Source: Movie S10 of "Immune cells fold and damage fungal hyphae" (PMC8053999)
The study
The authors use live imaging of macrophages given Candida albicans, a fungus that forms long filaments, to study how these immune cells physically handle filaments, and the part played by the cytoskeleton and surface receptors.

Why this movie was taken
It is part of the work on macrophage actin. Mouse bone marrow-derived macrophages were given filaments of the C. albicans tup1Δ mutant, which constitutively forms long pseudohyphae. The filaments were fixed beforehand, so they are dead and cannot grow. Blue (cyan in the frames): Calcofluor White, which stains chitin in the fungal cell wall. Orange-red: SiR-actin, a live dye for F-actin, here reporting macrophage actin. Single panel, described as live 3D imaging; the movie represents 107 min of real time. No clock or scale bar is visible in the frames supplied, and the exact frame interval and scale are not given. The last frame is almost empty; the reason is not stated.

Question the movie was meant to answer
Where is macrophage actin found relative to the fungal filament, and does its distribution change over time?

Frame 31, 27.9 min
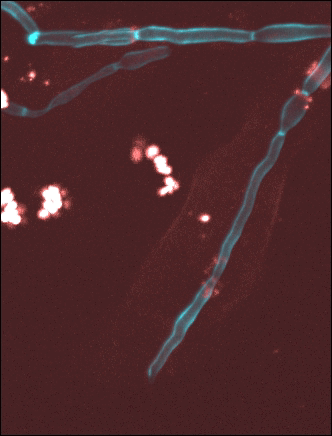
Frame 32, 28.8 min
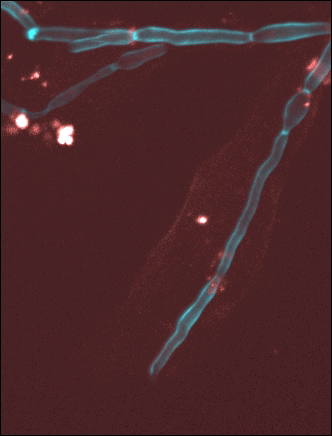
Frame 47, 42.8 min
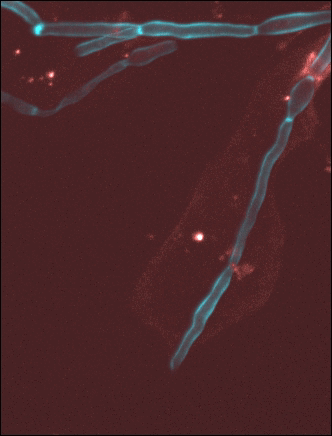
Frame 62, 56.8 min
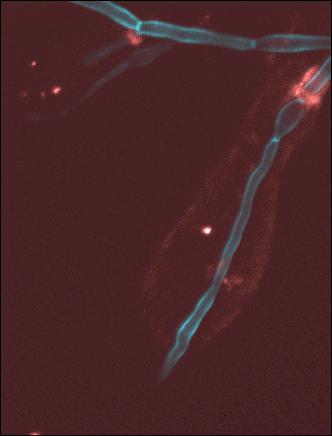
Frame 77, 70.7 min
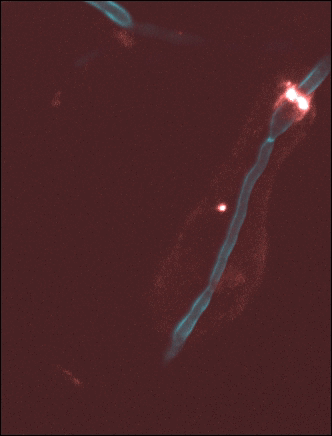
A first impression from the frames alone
The gripped septum selectively loses its bright chitin band and tapered neck while the collar sits on it. Seen: until about 33.5 min this septum is a bright narrow bar with a tapering neck below it. From 42.8-48.4 min the bar looks oblique and dimmer. By 54.9-60.5 min the swollen cell ends in a blunt rounded cap, with actin between it and the first cell, while the ungripped distal septum stays sharp. Inference: the joint may be kinking in depth, so that the septum is viewed obliquely, before any in-plane fold shows. Macrophage-driven bending of hyphae at septa is plausible, and the filament is dead, so growth is excluded. Tilt and masking by bright SiR-actin are the main alternatives.

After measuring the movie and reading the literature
Actin hides the fungal joint in the image
In one movie of one dead fungal filament, the bright chitin band at a joint seems to vanish under a ring of macrophage actin, but it is visible again in every frame in which the ring's signal there is low, so most of the loss is the actin colour covering it.

Two tests the claim needs cannot be run: the 3D angle from the z-stack, and Calcofluor from the separate channel. One measurement also goes against a pure masking account: at matched actin the gripped septum is about 23% weaker in frames 45-63 than before, and the side walls show no such drop.

The disappearance itself is explained by actin. A macrophage actin collar settles on the joint between the first branch cell and the swollen cell, and the bright chitin band fades in the merged movie. I separated the dyes with colours calibrated in actin-only and fungus-only regions and read the band at a fixed distance from the distal septum. After frame 44 it is visible in 15 of 15 frames with low local actin and 1 of 28 with high actin. In frame 80, when the collar moves up, a centred band and tapered neck return at 0.67 of the distal septum, against an early median of 0.68 at that actin level. The filament is dead, so it did not rebuild the joint. Because unmixing subtracts actin, I rest the case on the return, which is visible by eye, and not on the correlation of -0.94.

Two controls show masking elsewhere. Side walls of the swollen cell lose Calcofluor under actin in all three time windows. The distal septum, the reader's control, is covered from about frame 87 and a bright spot at that joint is back in frames 105-107, after the collar passes. The apparent selectivity for one joint reflects where actin sat.

A kink in depth is not shown. Septum-to-septum length is 47.4, 47.2 and 47.0 pixels before, during and after, which limits tilt of the swollen cell. The first cell could still tilt; it leaves focus later, and its in-plane bend rises by 3-4 degrees, measured on a cell cut by the frame edge. A small, reversible bend or squeeze may explain the residual dip, but part of that fall came before the collar, and blur or nonlinear merging would look the same.

The paper reports actin rings around septa in this movie and folding at septa. Its separate CFW panels keep the hyphal wall where the merge shows actin. It and PMC11482207 report more exposed chitin in or around damaged internalised hyphae, not less. S11 lacks Calcofluor and S6 and S9 are brightfield, so no repeat was possible. Verdict for this one septum: display masking, about 90% likely.

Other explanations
1. Kink in depth. The decisive test, the 3D angle from the z-stack, cannot be run. Tilt of the first cell alone is not excluded: parent hypha and first cell leave focus from about frame 62-80. Against a kink as cause of the loss: swollen-cell length constant within 1%, bend change 3-4 degrees in plane, band and neck back at frame 80. About 4%. 
2. Lasting loss or damage of chitin. Against: return at frame 80 at 0.67, and the cells still look joined in frames 98-100. Electron microscopy cannot be run. About 1%. 
3. A brief squeeze or small bend that really dims the band by about 23%. For: residual dip, 3-4 degree change. Against: nonlinear merging or blur from adjacent bright actin gives the same, and part of the fall precedes the collar. About 5%. 
4. Fading or focus alone: the distal septum falls from about 159 to 93, so they contribute, but cannot give frame-to-frame returns.

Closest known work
PMC8053999 (opened, source): same actin rings at septa, folding and fracture at septa; reports more chitin exposure at fractures, not loss. PMC11482207 (passages read): CFW and phalloidin on internalised live C. albicans; more exposed chitin and β-glucan, fracture at septal junctions; live fungus, opposite direction. PMC5897098 (passages read): F-actin cuff around hyphae, stable at least 90 min. PMC10581180 (passages read): actin rings with Cx43 and Arp2 in folding. Left as new: nothing biological established.

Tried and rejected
First angle estimate ran to its search limit, replaced by a wall-ridge fit. First tracker locked on the wrong spot in frames 16, 20 and 40, and the second left the septum in several frames of 64-78; the fixed-position test replaced both for counting. In a check the search leaves the distal septum in frames 89-104, so those values are not septum values. Frame 15 (striped) left out of the septum measurements. Correlation with time (-0.76) not used. The linear early fit gave 0.52 observed against 0.64 predicted (n=10) for frames 45-63; a check confirms that deficit.

